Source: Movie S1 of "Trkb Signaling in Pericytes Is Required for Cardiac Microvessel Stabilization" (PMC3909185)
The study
The authors ask what the growth factor BDNF and its receptor tyrosine kinase TrkB do in pericytes and smooth muscle cells, the cells that surround small blood vessels of the heart. They use mutant mice and, for work in culture, human umbilical smooth muscle cells (HuSMCs), which express full-length TrkB.

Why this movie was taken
It is the BDNF condition of the live-imaging experiment; a companion movie adds a Trk kinase inhibitor. HuSMCs on glass-bottom dishes were kept in serum-free medium overnight, then filmed at 37°C and treated with BDNF (100 ng/ml). Imaging is time-lapse differential interference contrast (DIC) with a 60X objective, in grey; there is no fluorescent marker, and the light and dark shading comes from the optics. It is a single panel with one cell in view. Images were captured every 15 s; the file has 92 frames, but no clock or scale bar is visible in the first and last frames. It is not stated whether the first frames come before BDNF was added.

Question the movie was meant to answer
Does the shape or surface of a smooth muscle cell change during BDNF treatment, and if so how, where and when?

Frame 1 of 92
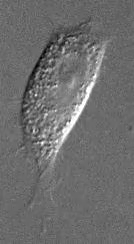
A single vascular smooth muscle cell is attached to glass, where its shape reflects a balance between actomyosin tension, adhesion to the substrate, and actin polymerisation pushing the membrane outward. In the vessel wall such cells support and contract around the endothelium. Here the experiment asks whether BDNF can shift that balance. From other work, BDNF binding makes TrkB dimerise and phosphorylate itself, activating PI3K, PLCγ and Ras pathways; through Rho-family GTPases such as Rac, these can remodel cortical actin within minutes. Serum starvation lowers competing growth-factor input.

At this point the cell is elongated and fairly thick, its steep flanks giving the strong DIC shading. The nucleus probably occupies the smooth oval region with a denser spot, perhaps a nucleolus, while the surrounding cytoplasm is packed with granules, likely mitochondria and vesicles. One end narrows into thin, branching processes that look like a tail held by adhesions or retraction fibres; the opposite end carries a thin, irregular membrane fringe, a possible site of protrusion. The long sides are smooth and taut, with only a few fine filaments and no broad lamella or obvious blebs. A still cannot show whether the fringe is active, and BDNF may already be present.

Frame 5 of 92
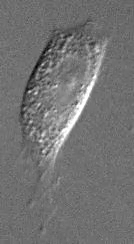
Over about one minute the cell holds its overall shape, so tension and adhesion along the body still balance. The thin membrane at both ends is being remodelled. Beside the tail, the short spikes on the flank give way to a faint, flat veil, and a fine strand appears next to the existing processes from the second frame and persists, with the farthest tip becoming more distinct. Actin-driven spreading between attached filaments would probably explain this, although a slight focus change could also bring such thin structures into view. At the opposite end, the fringe changes outline without clear net advance.

Inside, granules rearrange between 15 s frames while the nucleus stays put, consistent with organelle transport and cytoplasmic jostling. No blebs or large ruffles form. This could be basal activity or an early BDNF response; without a known addition time, the frames cannot separate them.

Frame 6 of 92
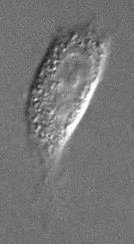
The cell makes no clear change of shape in this 15 s step. Its body keeps nearly the same length, width and taut flanks, so cortical tension and adhesion seem still to be balanced. The whole cell shifts sideways together and the focal plane changes at once, which points to a disturbance of the dish or focus rather than crawling. Such a jolt could come from adding BDNF, but that is a guess, as no addition time is given.

The optical section now probably lies higher in the cell: the nuclear outline and a curved internal feature, perhaps the nucleolus, are sharper, and the granules around them look rounder. The tail processes and flat veil, which lie close to the glass, fade almost completely, so their loss cannot be read as retraction. The fringe at the opposite end is also blurred, and a faint smudge beside the long flank is too indistinct to call a protrusion. Any BDNF response is best judged against this new view.

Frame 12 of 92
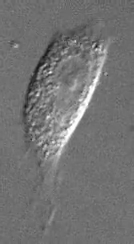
The cell keeps its elongated shape and its attachments over these 90 s, so tension and adhesion still balance and no strong response to BDNF is visible yet. The medium around it has been stirred: a particle passes beside the curved flank 15 s after the jolt, two more lie near the cell in the last frame, and cell and background creep partly back together. This makes an addition of liquid, perhaps BDNF, more plausible, without proving it. The smudge beside the flank was probably such a particle, not a protrusion.

The tail processes return gradually, ending with a sharp distal strand and faint fine filaments beside the tail's base. As the optical section is probably settling back toward the glass, this is better read as persistent adhesions coming into view than as new outgrowth, and it supports the earlier view that the tail had not retracted.

At the opposite end, a thin, pale membrane veil becomes clearer beyond the granular cytoplasm in the last two frames. It could be a small actin-driven lamella, but the same focus change could reveal it. Granules now look finer and partly aligned obliquely, probably organelles at a lower level, while the nucleus stays in place within the cell.

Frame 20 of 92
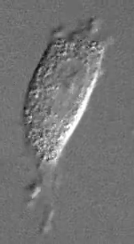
The cell begins to ruffle its thin margins at both ends, the first clear surface change in the movie. At the broad end, the flat veil starts to thicken at its far corner about one minute into this two-minute interval, then rises into separate, strongly shaded folds on both sides of the end. At the tail, the distal tip thickens, and in the last frame a steep ridge stands along the side branch. Its true onset may be earlier, because the file holds weakly changing areas nearly fixed here. The folds are new shapes while the granules stay sharp, so refocusing alone is unlikely.

Probably, Rac-driven, Arp2/3-branched actin pushes membrane that is poorly anchored, so it lifts and folds instead of spreading; small blebs are possible but less likely given the irregular, elongated shapes. TrkB signalling would fit, though the addition time and a control are missing here.

The long flanks stay taut, apart from a few short spikes, at least one of which stands where a particle lay at the start and may be debris. The nuclear region and granular cytoplasm start to slide toward the tail, by about 1% of the cell's length, drawing back from the broad end. Mild contraction there, or a pull from the tail, could move them.

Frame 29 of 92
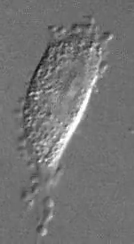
The cell's surface activity spreads from its two ends onto its sides over these 2¼ minutes, while the body stays elongated. By about 45 s, projections show on the curved flank near the tail and on both sides of the tail base; those on the curved flank then appear farther along it. These first ones may have begun a little earlier, because the file holds weakly changing areas nearly fixed just before. The straight flank gains a clear knob near the broad end only in the last 30 s or so. The broad-end folds reshape within tens of seconds: one becomes a loop, then splits into small lumps, while the neighbouring corner sends out a short finger. Such turnover without net advance fits actin-driven ruffling of poorly anchored membrane.

The distal tail becomes beaded and ends in a round swelling, without clearly lengthening. This shape makes blebbing more plausible than I suggested earlier, at least here: contractile pressure may push out membrane that has loosened from its cortex, although tension-driven beading of a thin process is also possible. The nuclear region keeps creeping tailward at about the same slow rate, so interior movement accompanies the surface change.

BDNF–TrkB signalling could alter both actin assembly and contractility, but this movie alone cannot assign the cause.

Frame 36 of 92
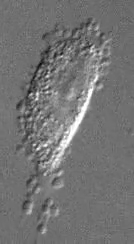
The cell's margin is shifting from irregular folds to clustered rounded swellings, so I now favour blebbing as a major part of the response, rather than the mostly ruffling activity I proposed at the broad end. Over these 105 s, the loops and finger there become a row of small lumps that continues onto the adjoining straight flank. Beside the tail base a large swelling pops out within about 15–30 s, roughly 75 s into the interval, then holds its size. On the side branch another inflates within 30 s and has shrunk again by the end, while that branch rounds up at its tip and the mid-tail bead becomes several lobes. Larger bulges appear on the curved flank in the last 30 s.

These speeds match blebs in other cells, which expand over about 10–30 s and retract over 1–2 minutes [PMC4632591]. Probably, myosin-driven pressure pushes out membrane where its link to the cortex is weak, perhaps through RhoA–ROCK signalling downstream of TrkB. Ruffles seen edge-on, or stress from starvation or illumination, remain possible. The body barely shortens and most of the straight flank stays smooth, so the change is still mainly peripheral, without whole-cell collapse.

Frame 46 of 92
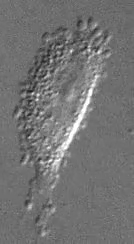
The cell's blebbing becomes dynamic and more widespread over these 2½ minutes, with some swellings shrinking as others form. The round swelling beside the tail base flattens into an elongated fold within about 75 s, the tail beads become smaller and less round, and the knob on the straight flank near the broad end fades. At the broad end, one rounded bulge appears within a single 15 s step about 90 s in and a second beside it 30 s later; both persist. This turnover supports blebbing: in other cells, an actin cortex re-forms under a bleb's membrane and is pulled back, probably by myosin, over a minute or two [PMC4632591].

The last smooth stretch of the curved flank, toward the broad end, becomes lumpy and loses its steep edge, perhaps as the cortex loosens there or the margin flattens, though a slight focus drift could contribute. The straight flank stays taut, with only small knobs, so stiff actin bundles probably resist pressure there. Body length barely changes, arguing against collapse; BDNF's role remains unproven here.

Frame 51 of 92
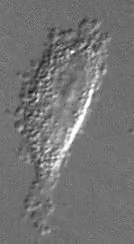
The cell is now drawing the granular body of its curved side slightly inward, so contraction probably reaches the body as well as the margin. Over these 75 s the granular cytoplasm withdraws along the stretch toward the broad end by only about 1–3% of the cell's width. Its edge regains only a little of the steepness lost earlier, and rounded lumps are left standing outside it, so the cell's full width does not fall. A fine strand emerging mid-flank is probably a retraction fibre, held by an adhesion as the edge recedes, although a slight focus change could also have revealed it.

Myosin pulling a reassembled cortex inward would explain this, and the same pressure could sustain the blebs. The two round bulges at the broad end elongate within 15–30 s, then join into an irregular fold; the swelling beside the tail base fades, and the side branch's bulb breaks into smaller lumps. Ruffling and blebbing thus probably coexist.

The straight flank stays taut along its middle, but its smooth edge shortens as lumps spread from the broad end. Body length barely changes, so the granular body tightens a little inside a margin that stays as wide as before. BDNF's role remains untested here.

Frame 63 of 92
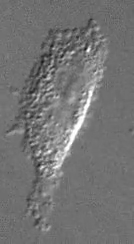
The cell is pulling in many of its rounded swellings while still making new, more angular projections, so the membrane keeps turning over without general collapse. At the broad end, the irregular fold spreads into a nearly continuous rim within about a minute, then breaks by 2 minutes into a low row of lumps with one narrow peak at the corner, which persists. This merging and splitting fits actin-driven ruffling better than isolated blebs.

Along the curved flank, the separate lumps shrink or flatten against the body, probably as a reassembled actomyosin cortex draws them in. The granular edge moves little, so the earlier inward pull has slowed. A pointed, flat process then appears on this flank within a single 15 s step, where small lumps had stood, and persists for the last 45 s. So fast a start, with the cell's granules still sharp, suggests a real protrusion, perhaps a small lamella or membrane stretched toward an adhesion; because a faint veil also shows beside it, a focus change could have contributed.

The tail stays anchored, and the straight flank remains taut.

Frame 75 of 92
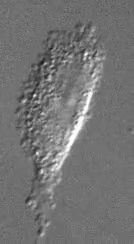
The cell keeps remodelling its margin over these 3 minutes, and new protrusions are short-lived. The pointed process on the curved flank shortens and is gone by about 90 s while neighbouring structures stay sharp, so it was probably a real, weakly anchored protrusion rather than a focus effect. Rounded lumps then crowd that stretch and the margin moves slightly outward, suggesting renewed blebbing, although ruffles seen edge-on could look similar.

At the broad end, the single peak widens into several folds and a second peak rises at the opposite corner by 90 s, then subsides within about a minute. The granular cytoplasm draws back there, leaving a flatter, organelle-poor rim, probably because contraction pulls the cell interior inward while thin membrane stays attached.

The tail narrows into separate beaded strands and its tip reaches slightly farther, so thinning under tension is likelier than detachment. Small knobs still stud the middle of the straight flank, some of them longer than before, but its edge stays taut. BDNF's role remains unproven here.

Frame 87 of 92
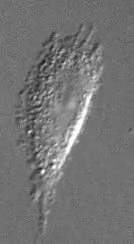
The cell draws in loose membrane at both ends while staying anchored, so retraction under tension now shows more than new blebbing. At the broad end, folds stand at both corners within about a minute and then sharpen. By 3 minutes the thin rim between them has pulled back into a concave edge, leaving two straight, narrow, parallel spikes. These are probably retraction fibres or ridges held by adhesions, although actin-bundled filopodia would look similar.

The tail's beaded strands merge over the last 1½ minutes into one thin, straight process, and the side branch moves in toward the body. The thicker part of the tip draws back slightly while a finer thread continues beyond it, so the tail probably still holds the glass farther out. This supports the earlier reading of thinning under tension, without detachment.

The curved flank remains lumpy and fills out slightly near the tail base, while a fine mid-flank spike appears and shortens within about a minute, so local protrusion continues. The straight flank stays taut and body length barely changes. Myosin-driven contraction balanced by lasting adhesions would explain this; BDNF's contribution cannot be separated here.

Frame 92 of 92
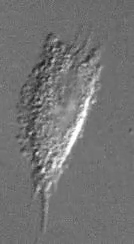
The cell tightens further at its ends over these last 75 s, pulling in membrane between fixed anchor points. At the broad end, the margin recedes into a deeper notch and lumpy cytoplasm gathers in the corner on the curved side. The two parallel spikes fade but their tips hardly move as their bases come to lie farther inward, which favours retraction fibres over growing filopodia. The nuclear region slips tailward again, faster than in the minutes before, so the interior moves away from the retracting end.

The straight flank's steep edge lengthens toward the broad end within about 30–45 s, reversing its earlier shortening, probably as cortical actomyosin tightens there. Small knobs still dot it. The tail loses its last beads and becomes smooth and straight, while loose lobes at its base merge into a narrower taper, as expected under axial tension. The curved flank draws in near the tail but stays lumpy farther along.

Across the movie, surface activity began at both ends, spread to the flanks, then gave way to retraction at the broad end and thinning of the tail; the middle of the cell did not narrow overall. Meanwhile the nuclear region moved tailward by roughly 7% of the cell's length. TrkB-driven actin and myosin remodelling could explain this, but attributing it to BDNF needs the addition time and controls, including the Trk-inhibitor movie.

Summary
The smooth muscle cell's outline reflects actomyosin tension pulling inward, adhesions resisting, and actin or internal pressure pushing membrane out. From other work, growth-factor receptors such as TrkB can change these through Rho-family GTPases; no molecule is visible here. Times count from frame 1, not from BDNF addition. Until about 3½ minutes the cell keeps smooth flanks and thin, flat ends. At about 3¾–4¾ minutes both ends begin to fold and thicken. By 7 minutes projections reach both sides, and by 8¾ minutes rounded swellings surround much of the margin and tail, probably blebs mixed with ruffles. They turn over within tens of seconds to minutes. Around 12½ minutes the granular body on the curved side draws slightly inward, and a pointed process comes and goes between about 14¾ and 17 minutes. From about 18½ to 22¾ minutes the broad end retracts into a notch, leaving probable retraction fibres, while the beaded tail becomes one straight process. Throughout, the nuclear region creeps tailward. The cell never detaches, probably because adhesions balance contraction.

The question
Yes: the surface changes strongly and the shape moderately during the recording. Frames 1 and 12 show smooth sides. Folding starts at both ends by frame 20, reaches the flanks by frame 29, and is conspicuous, with rounded lumps, at frame 36. Frame 63 shows continuing remodelling with a flank process; frames 87–92 show the notched broad end and thin tail. The outlined area falls by roughly a sixth between frames 46 and 91, mostly at the ends. Onset times are good to about a minute, because the file holds weakly changing areas nearly fixed around frames 15–22. The movie answers only partly for BDNF: the addition time is unknown, there is no untreated control, and light or starvation could contribute. In the companion inhibitor movie, one cell that starts broad and flat makes no comparable ring of rounded lumps, which fits a Trk-dependent surface response. That cell nevertheless draws in its thin margin and narrows to a spindle, so retraction alone cannot be credited to BDNF. It is one differently shaped cell per condition. DIC also cannot firmly separate blebs from edge-on ruffles.

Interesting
1. The cell interior moves toward the tail. Between frames 12 and 92 the nuclear region shifts tailward by roughly 7% of the cell's length, slowing in the middle of the movie, while the tail stays anchored and a fixed speck on the glass barely moves. Contraction at the broad end, or early migration, could cause this. I am confident of the shift, less of the cause. Test: track labelled nuclei and fiducial beads, with and without blebbistatin.

2. The straight flank's middle keeps a taut edge with only small knobs while the curved flank becomes lumpy. Thick stress fibres may stiffen it. The asymmetry is clear; the cause is a guess. Test: image LifeAct and myosin light chain, then cut the flank by laser and measure recoil.

3. Activity begins about 2½ minutes after the whole-cell jolt near 1¼ minutes. Drifting particles pass the cell after the jolt, as if liquid had been added. If this marks BDNF addition, the delay could be signalling time. Confidence is low. Test: add BDNF or vehicle by timed perfusion, with phospho-TrkB time points and TrkB inhibition.

